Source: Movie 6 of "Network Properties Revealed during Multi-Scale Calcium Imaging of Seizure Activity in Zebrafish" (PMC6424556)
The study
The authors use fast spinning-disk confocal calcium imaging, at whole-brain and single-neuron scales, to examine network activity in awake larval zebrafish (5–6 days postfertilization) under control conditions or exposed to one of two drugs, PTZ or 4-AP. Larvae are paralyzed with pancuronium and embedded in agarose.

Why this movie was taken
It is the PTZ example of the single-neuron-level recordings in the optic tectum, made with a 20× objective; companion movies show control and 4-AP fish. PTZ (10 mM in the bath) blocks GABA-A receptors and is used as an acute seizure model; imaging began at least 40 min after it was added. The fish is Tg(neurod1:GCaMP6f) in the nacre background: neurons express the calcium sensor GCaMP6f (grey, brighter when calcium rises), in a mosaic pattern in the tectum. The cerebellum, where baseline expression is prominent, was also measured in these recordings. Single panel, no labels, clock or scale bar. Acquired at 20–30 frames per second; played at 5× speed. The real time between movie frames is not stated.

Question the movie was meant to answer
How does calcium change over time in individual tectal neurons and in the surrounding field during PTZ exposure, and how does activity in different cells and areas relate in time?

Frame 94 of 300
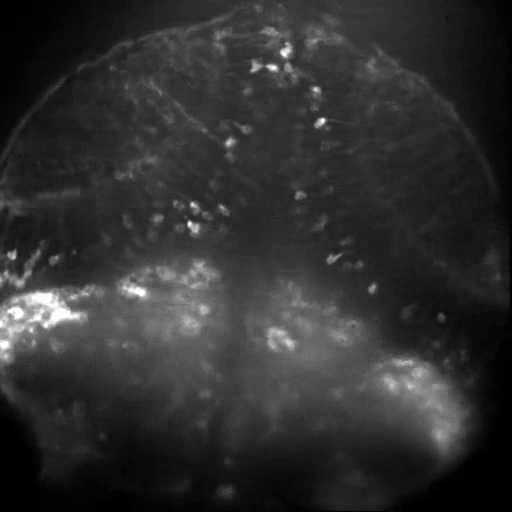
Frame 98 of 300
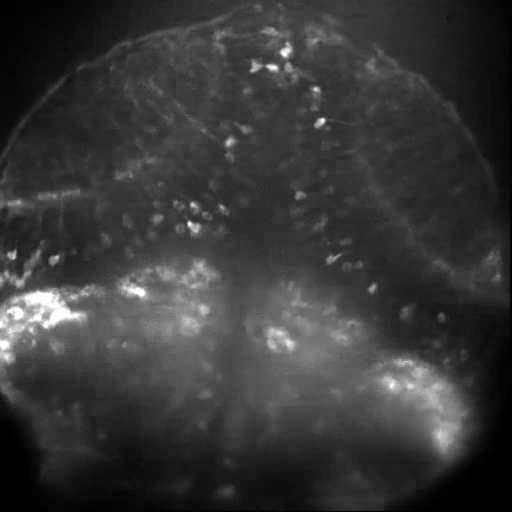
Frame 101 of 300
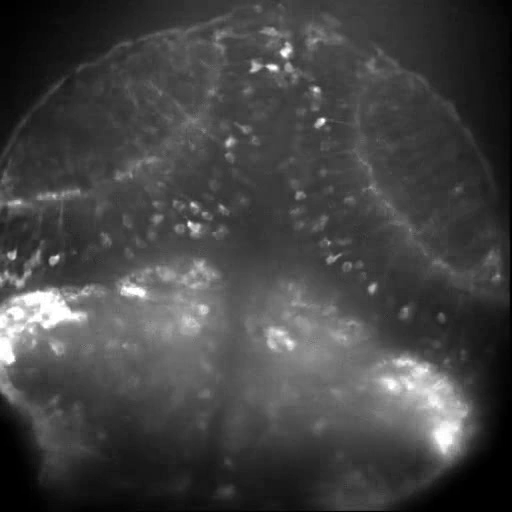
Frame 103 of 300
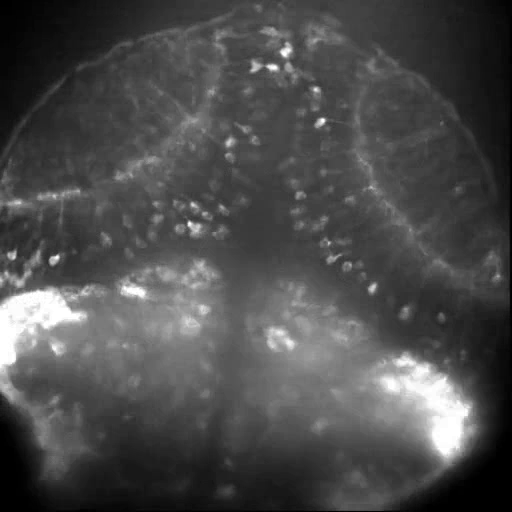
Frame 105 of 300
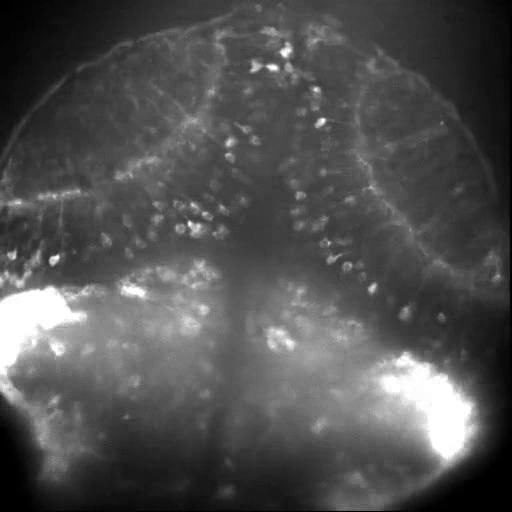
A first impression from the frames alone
The broad discharge selects one deep tectal lamina in both lobes. In the frames, a narrow deep band lights in both lobes (clear by 98, strongest about 104-107) while superficial neuropil stays much dimmer. Outside this episode, events are mostly round patches, including in superficial neuropil. The spatial rule therefore changes from patch to lamina when the event becomes regional. Loss of GABA-A inhibition alone would be expected to excite every layer. From established knowledge, deep laminae carry non-retinal input and tectal output axons as well as some retinal axons. My inference is that a shared non-retinal input or recurrent output collaterals carry the discharge.

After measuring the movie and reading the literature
One seizure lit a deep midbrain layer
In one drug-treated zebrafish larva, a single seizure-like discharge lit a thin layer beside the nerve-cell bodies on both sides of the visual midbrain, while seven of nine outer spots that flashed in small local events showed no matching response.

The limits come first. This is one discharge, in one fish, in one plane. The 5x PTZ movie, a different recording too coarse to resolve the band, shows outer neuropil filling in two discharges. Nothing here separates axons from dendrites or retinal from other inputs.

The larval tectum has a deep layer of cell bodies and, outside it, a neuropil of stacked laminae. At frames 97-110 a band 9-10 px wide brightens at their border along 96-100% of its measured length and peaks at frame 103 in both lobes. Resting label does not explain it: the band is only 3-6 grey levels above its flanks at rest but gains 22-32 over them, and its fine structure gains four to five times more than structure 25-45 px further out.

Local events serve as controls. In 7 of 9 patches the area that flashed did not stand out in the discharge, at fine or coarse scale. Two left-sided patches just before the discharge (f76-80, f84-90) did stand out, though only the first rose further. The f76 event also lit the left band about 20 frames early. The patch-to-lamina rule is therefore a tendency. Superficial brightening matches midline haze within about 15% on the left but exceeds it 1.3-fold on the right, so some diffuse superficial recruitment remains possible.

The best explanation is that the band is deep dendrites and local axons of periventricular neurons firing together. Fifty-three of 87 somata rise with it, fewer than the paper's figure of over 90%. In the 4-AP fish a piece of the same border strip lights with a visibly connected soma, though that soma also fires with little strip signal. Thirty-nine of 53 somata follow the band by about a frame; slow somatic calcium could cause this, but so could shared input arriving first.

The first reader's premise that losing inhibition should excite every layer is weak: reviews report that bicuculline lets large stimuli reach deep neuropil that GABA normally shields. Recurrent collaterals remain plausible and non-retinal input untested.

The source paper, in all five figures, treats neuropil as a whole or plots only somata and cerebellum. Two PTZ light-sheet papers, in the passages read, also treat tectum as one region. I found no laminar profile of a tectal seizure in open literature; subscription papers were not searchable. Depth profiles over several 20x discharges with sparse labelling would decide whether this is a rule.

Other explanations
1. Shared non-retinal afferents (about 25%, may coexist). For: 39 of 53 somata lag their band by a median of about 1 frame; both lobes within 0.7 frame; hypothalamic axons reach this lamina. Against: slow somatic calcium and scatter of 2.65 frames could give this lag; the cited hypothalamic input is inhibitory; the band starts locally on one side at f76 and lights in pieces in 4-AP. Untested.
2. Deep retinal axons (about 5%). About 5% of retinal axons go to SGC plus SAC/SPV. Whether this line labels them is unknown to me. Untested.
3. Labelling bias (about 15%). Resting density alone fails the gain test, but the mosaic line may favour deep-stratifying cells. Against: local events show bright labelled superficial processes.
4. Haze, focus or display artefact (<3%): cannot form a 9-10 px band in both lobes; drift ≤0.3 px. Haze does limit the claim about superficial layers.
5. Superficial processes refractory (about 5%): may apply to patches active earlier (f1-6, 58-62, 84-90); not to those first seen soon after, at f123-128 and f144-147.

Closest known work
Nearest, opened: PMC2949621 (review of Del Bene 2010): GABA antagonist lets large visual stimuli drive deep as well as superficial neuropil. Same: disinhibited deep neuropil. Left as new: a spontaneous seizure-like discharge outlining the deepest lamina in both lobes, with 7 of 9 local superficial patches not standing out.
PMC3650670 (opened): same result, deep-stratifying periventricular dendrites.
PMC6424556 (source, opened): whole-neuropil onset before SPV; no lamina.
PMC5777135 (opened): hypothalamic axons to the deepest lamina, inhibitory; no seizures.
PMC9139036 and PMC6124808 (opened, passages only): PTZ light-sheet; tectum treated as one region.
PMC6884480 (abstract only): intertectal neurons; visual.

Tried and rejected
Resting expression: rejected by local-excess and gain tests, although smoothed dF does correlate with F0 along depth 0-50 (r 0.76 L, 0.95 R). Drift, duplicates, saturation: rejected. Fine-scale filter hiding coarse patches: checked with a coarse patch-minus-ring test; 7 of 9 stay flat, 2 of 9 do not. Superficial signal being only haze: not established, right side exceeds midline 1.3-fold. Band lead as proof of afferent drive: not accepted, though 39 of 53 cells lag. Strict patch-versus-lamina rule: rejected. Generality across PTZ discharges: not supported by the 5x movie.

